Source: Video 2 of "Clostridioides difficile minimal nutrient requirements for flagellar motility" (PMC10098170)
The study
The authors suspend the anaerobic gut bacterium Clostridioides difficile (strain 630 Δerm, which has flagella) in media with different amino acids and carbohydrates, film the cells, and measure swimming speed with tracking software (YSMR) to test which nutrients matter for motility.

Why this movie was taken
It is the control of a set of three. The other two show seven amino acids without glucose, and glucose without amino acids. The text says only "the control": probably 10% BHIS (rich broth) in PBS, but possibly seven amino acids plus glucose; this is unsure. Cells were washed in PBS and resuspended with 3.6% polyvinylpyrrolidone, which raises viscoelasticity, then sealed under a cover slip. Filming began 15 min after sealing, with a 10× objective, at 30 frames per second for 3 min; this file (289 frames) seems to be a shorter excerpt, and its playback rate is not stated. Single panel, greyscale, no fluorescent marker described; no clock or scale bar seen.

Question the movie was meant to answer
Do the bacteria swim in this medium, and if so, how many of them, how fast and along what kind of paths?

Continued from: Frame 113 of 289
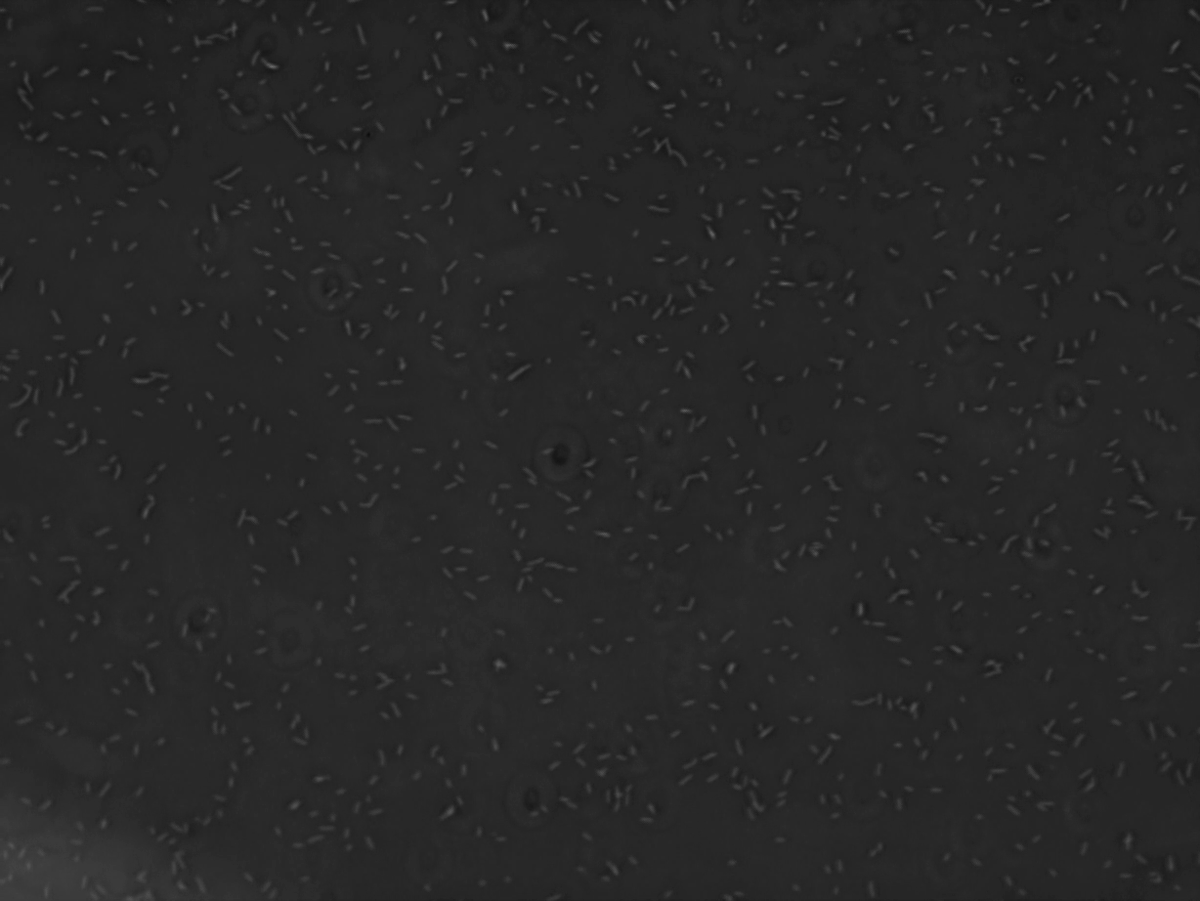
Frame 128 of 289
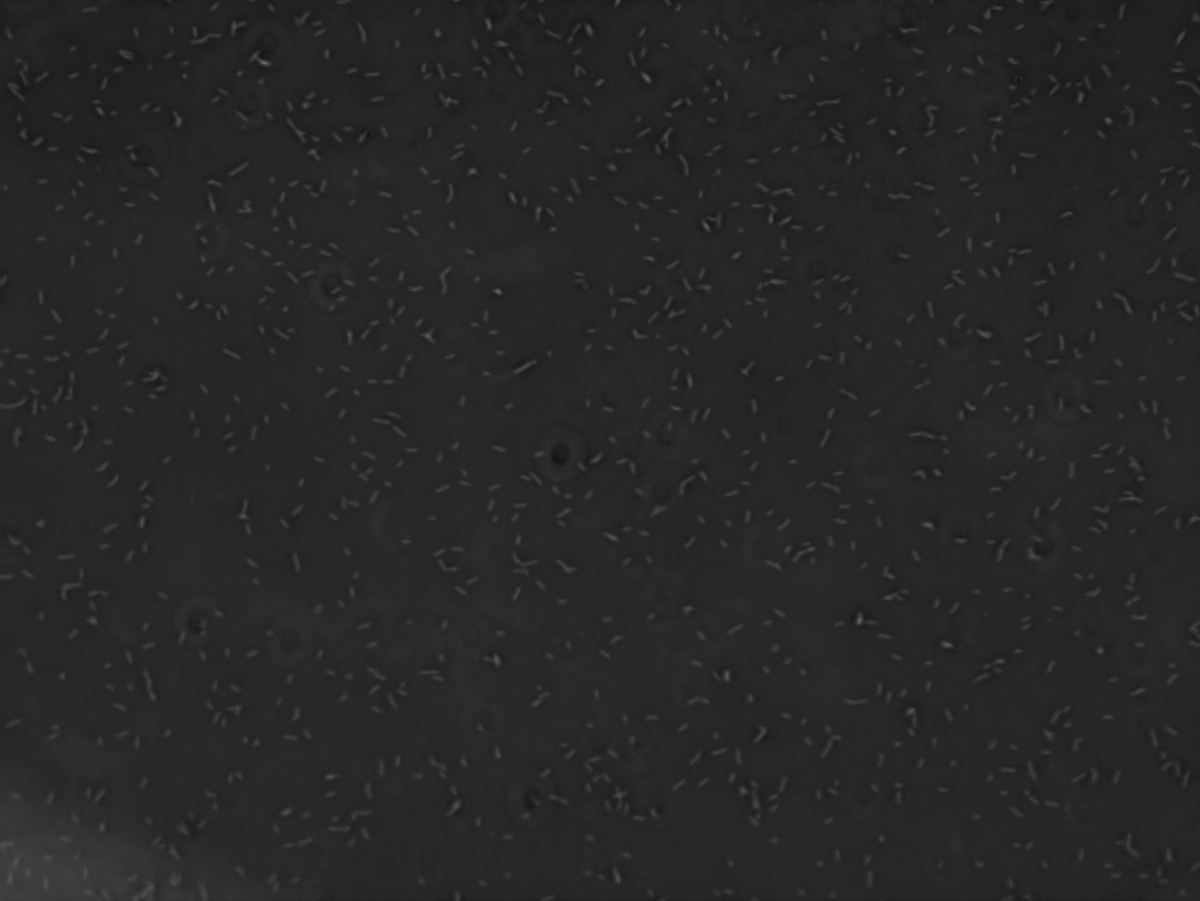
The *C. difficile* cells still appear energised: about four in five rods travel on separate headings without collective slowing. The long conspicuous rod gains somewhat over a quarter of its length along its axis without backing up, about what a short neighbour covers.

The clearest change is the making of a star-like knot. A bright upright rod, advancing lengthwise, meets short rods coming in from either side, until their outlines overlap as a compact cross. The members can be followed as separate cells before they meet, so the knot is a crossing of swimmers rather than one chain folding on itself. Elsewhere two rods pile up in the same way and partly hide each other.

These rearrangements build over several steps because the cells cover only part of a body length in that time, and steady thrust along each axis accounts for them. Whether bodies that touch also turn one another cannot be told from the outlines.

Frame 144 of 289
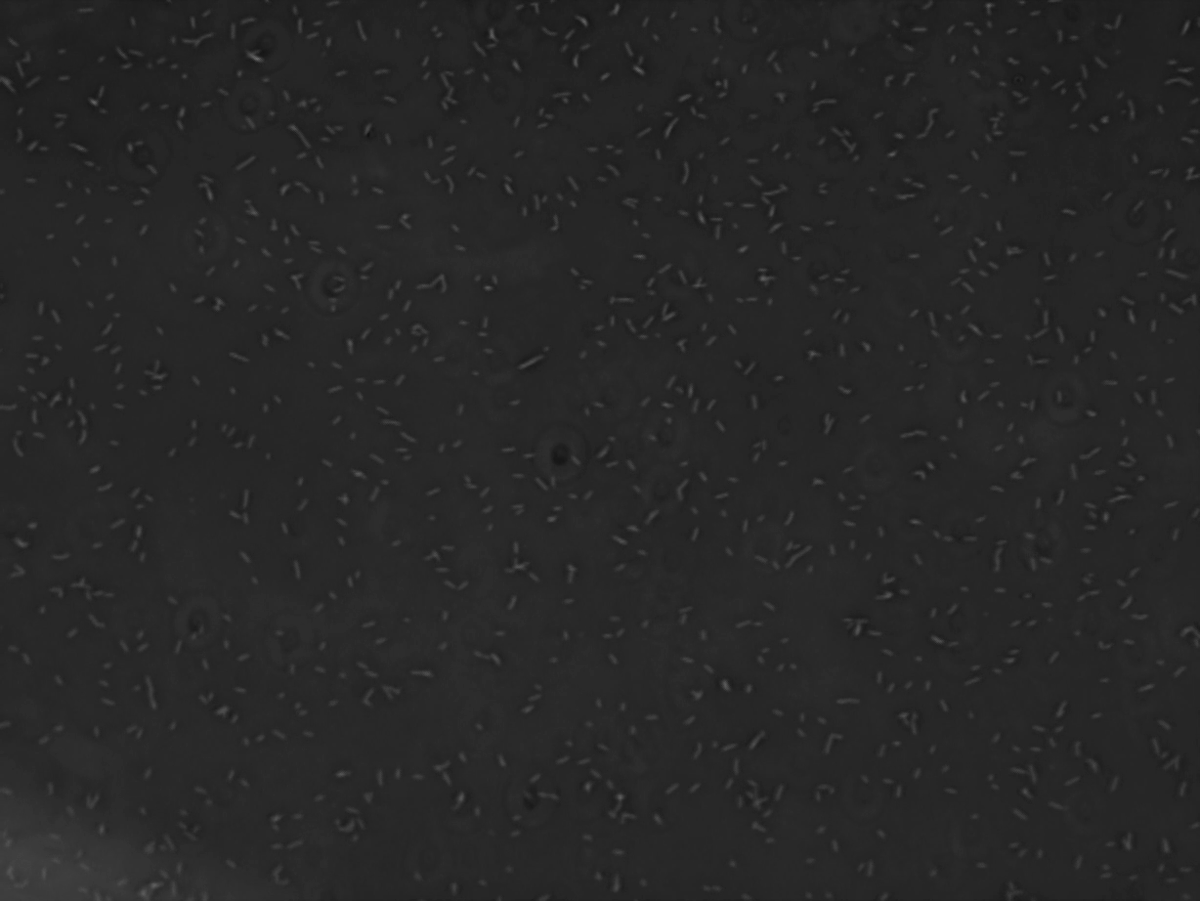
The *C. difficile* rods remain motile and uncoordinated: about four in five travel, neighbours often on opposed headings, and the long conspicuous rod advances somewhat over a quarter of its length along its own axis. That lengthwise progress still favours flagellar thrust over drift, with no collective slowing to suggest a failing energy supply.

Cell contacts keep changing as swimmers pass through one another's paths. The star-like knot spreads its arms because the bright rod slides on through it while the short rods from either side move past each other; the arms are separate cells going their own ways, not one group unfolding.

A different case is a long bent rod that swings from inclined to nearly upright with little travel, keeping its bend. Because it keeps one continuous outline, it is probably two sister cells not yet separated, or a single curved long cell. If its flagella push unequally along the bend, they would turn the body rather than drive it forward, although a slowly curving swimming path could look the same.

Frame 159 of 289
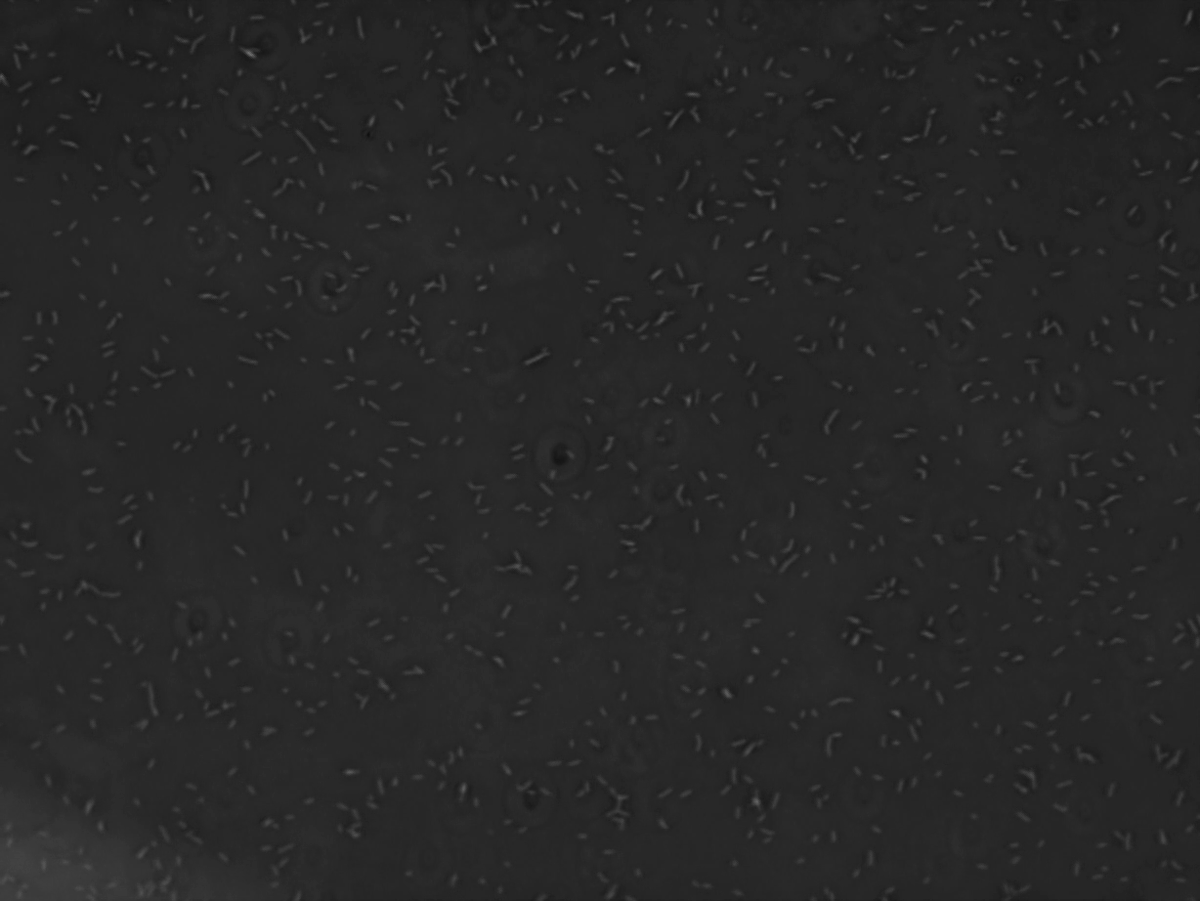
The *C. difficile* population stays energised: about four in five rods travel, on mixed headings and with no collective slowing. The long conspicuous rod gains somewhat over a quarter of its length along its axis, so its progress is steady and shows no dip in thrust.

The clearest change is the break-up of the star-like knot. Its members draw apart step by step until several separate rods lie where the cross had been, among them the bright rod that had passed through it. What might look like a knot opening into a V is thus a set of swimmers leaving a crossing. The opposite happens nearby, where two rods that were apart come to lie end to end and form an angle, which could be mistaken for a hinged pair.

The long bent rod that had swung upright keeps its continuous outline and turns little further, so it remains a likely candidate for unseparated sisters. A few isolated rods hardly shift while their neighbours move; they are probably weakly powered or held, but they are a minority.

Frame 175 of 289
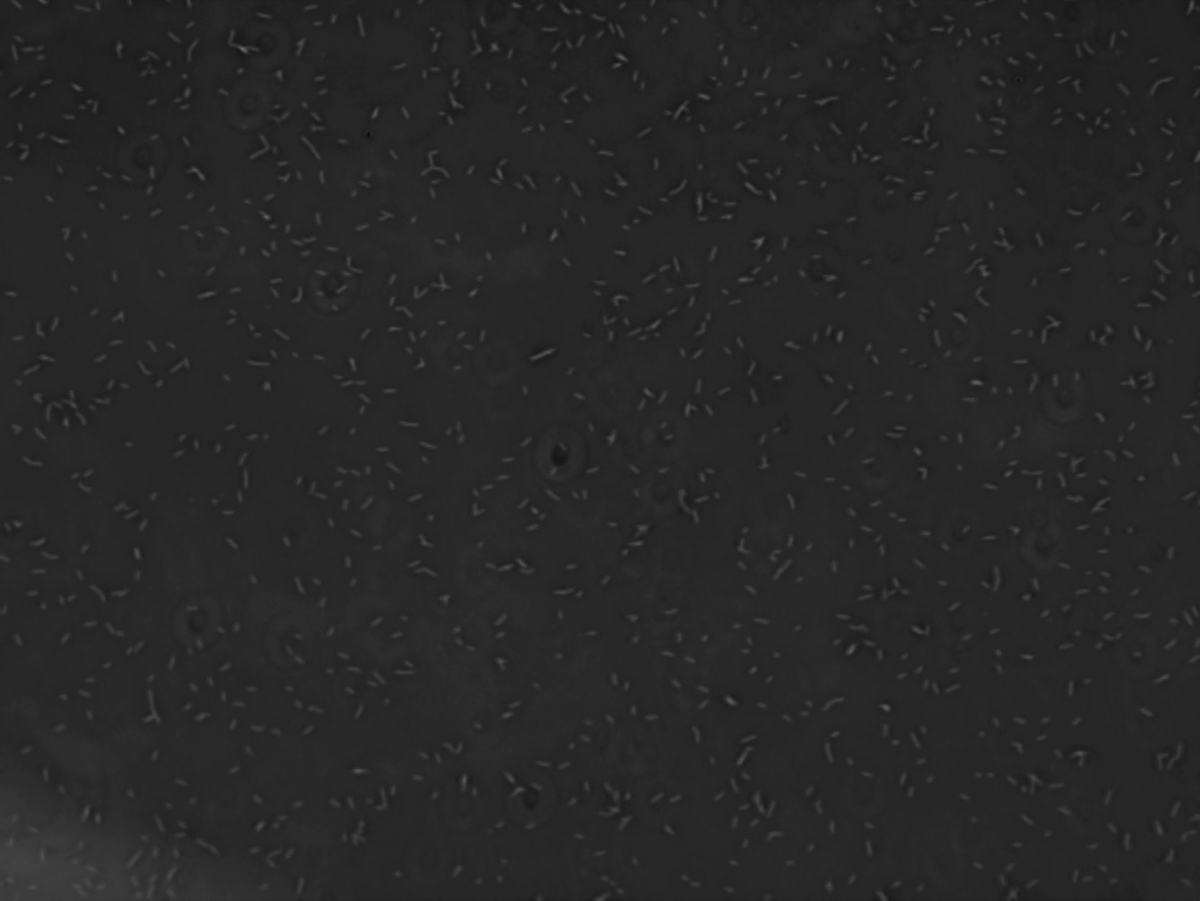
The *C. difficile* population remains motile: about four in five rods have again moved on, typically by about three quarters of a body length, with no collective slowing. The long conspicuous rod advances about a fifth of its length along its axis without backing up, slower than before but not stalled.

Fork-shaped outlines now appear at the feet of two long, roughly upright rods, and both come from arrivals. A short cell passing beneath one rod ends up against its foot and makes a small fork. At the other, the long bent rod, a short cell reaches the foot while a separate rod approaches from below, until the two long bodies lie nearly end to end and read as one S-shaped chain. The newcomers can be seen apart beforehand, so neither fork needs an attached cell swinging out, and growth or division is far too slow for this interval.

The upright rods also shift during these contacts, so they are not simply stuck. Touching bodies may nudge each other, but steady lengthwise swimming accounts for the shapes.

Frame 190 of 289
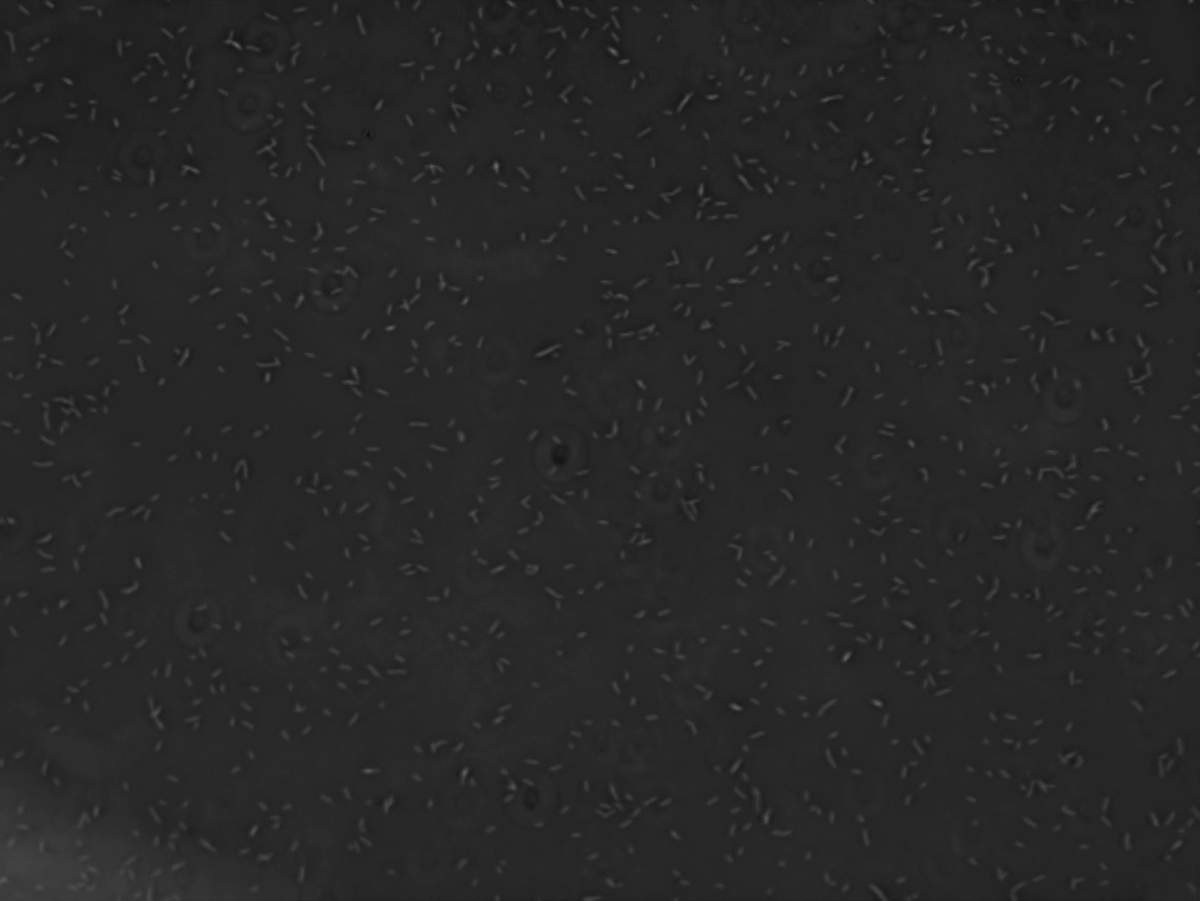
The *C. difficile* cells remain energised: about four in five travel on mixed headings without collective slowing, and the long conspicuous rod advances somewhat under a quarter of its length along its axis.

The clearest events are encounters at the two forked outlines. At one, the short cell that had come against the foot of a long rod moves up along its side, so that the pair briefly reads as a narrow hairpin or V before a gap opens between them. At the other, another swimmer arrives from the side, and the S-shaped outline becomes a hook and then a crossed, tilted figure. Both changes fit rods sliding past one another along their own headings at swimming pace.

A hinge at an unfinished division site would also give a closing angle, but a gap appears between the hairpin's two bodies and the third cell of the crossing was separate when it arrived. Contact in passing is therefore the better explanation, with some mutual steering possible while the bodies touch.

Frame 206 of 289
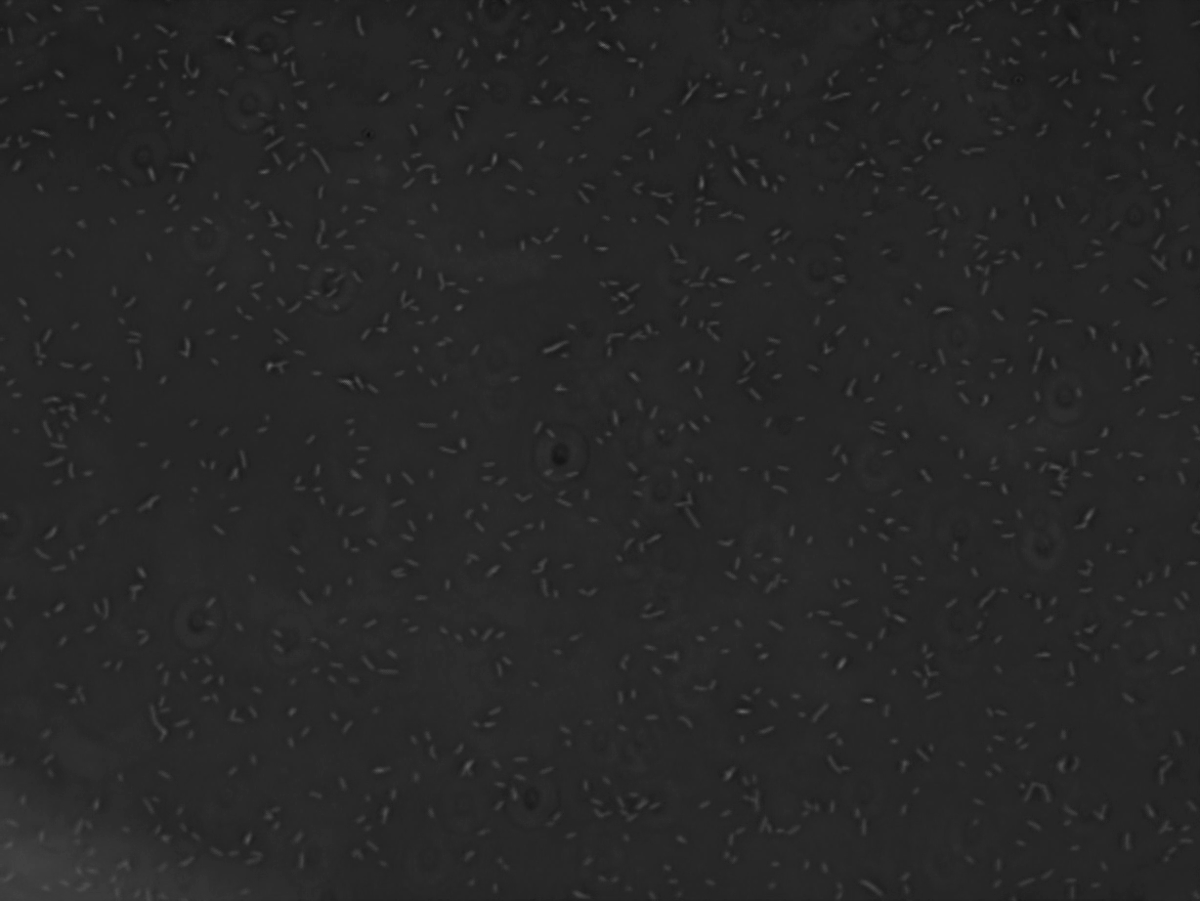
The *C. difficile* cells remain energised: about four in five rods keep travelling on mixed headings without collective slowing, and the long conspicuous rod gains about another quarter of its length along its axis.

The strongest change in outline is a zigzag lying nearly flat, which looks at first like a chain of joined cells and shortens step by step. Its members prove to be separate swimmers. The upright rod at one end detaches and stands alone, two short rods cross beneath the middle, and the rods on the other side overlap as they slide along their own axes. The compact figure at the end is therefore a new set of crossings, not one chain buckled by inward thrust, and no elastic joint is needed to explain it.

Nearby, a bright pair with a short rod at its foot closes into a narrower bundle as the short one comes alongside. In a layer this crowded, swimmers moving most of a body length in half a second will keep making and breaking such shapes. Shape change alone thus says little about whether cells are linked.

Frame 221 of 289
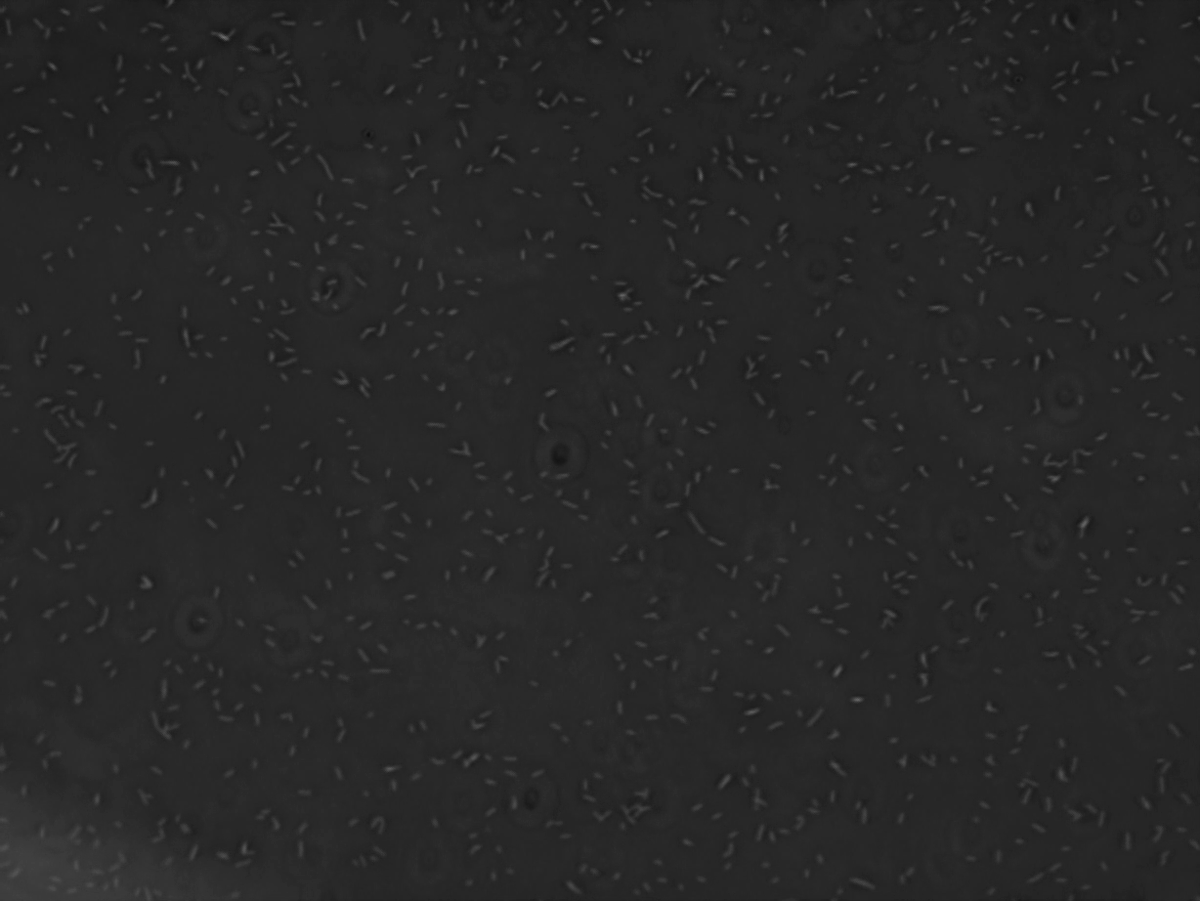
The *C. difficile* swimmers remain energised: about four in five rods keep travelling on mixed headings, with no collective slowing, and the long conspicuous rod gains roughly another quarter of its length along its axis.

Chance line-ups now produce outlines that resemble long chains. A loose star of short rods draws together until its members lie one above another as two upright stacks, which at a glance read as a single long arc. The rods are distinct before they overlap, so the arc is an alignment of swimmers rather than a folded pair opening. Elsewhere a compact figure of crossing rods spreads as one moves off and the rest slide past one another.

Grouping and dispersal therefore happen side by side with no common trend, as expected when independent cells cross a crowded thin layer. Growth is far too slow to lengthen anything here, and elastic recoil of flexible joints is not required. Brief sticking or steering during contact remains possible and would be hard to see at this resolution.

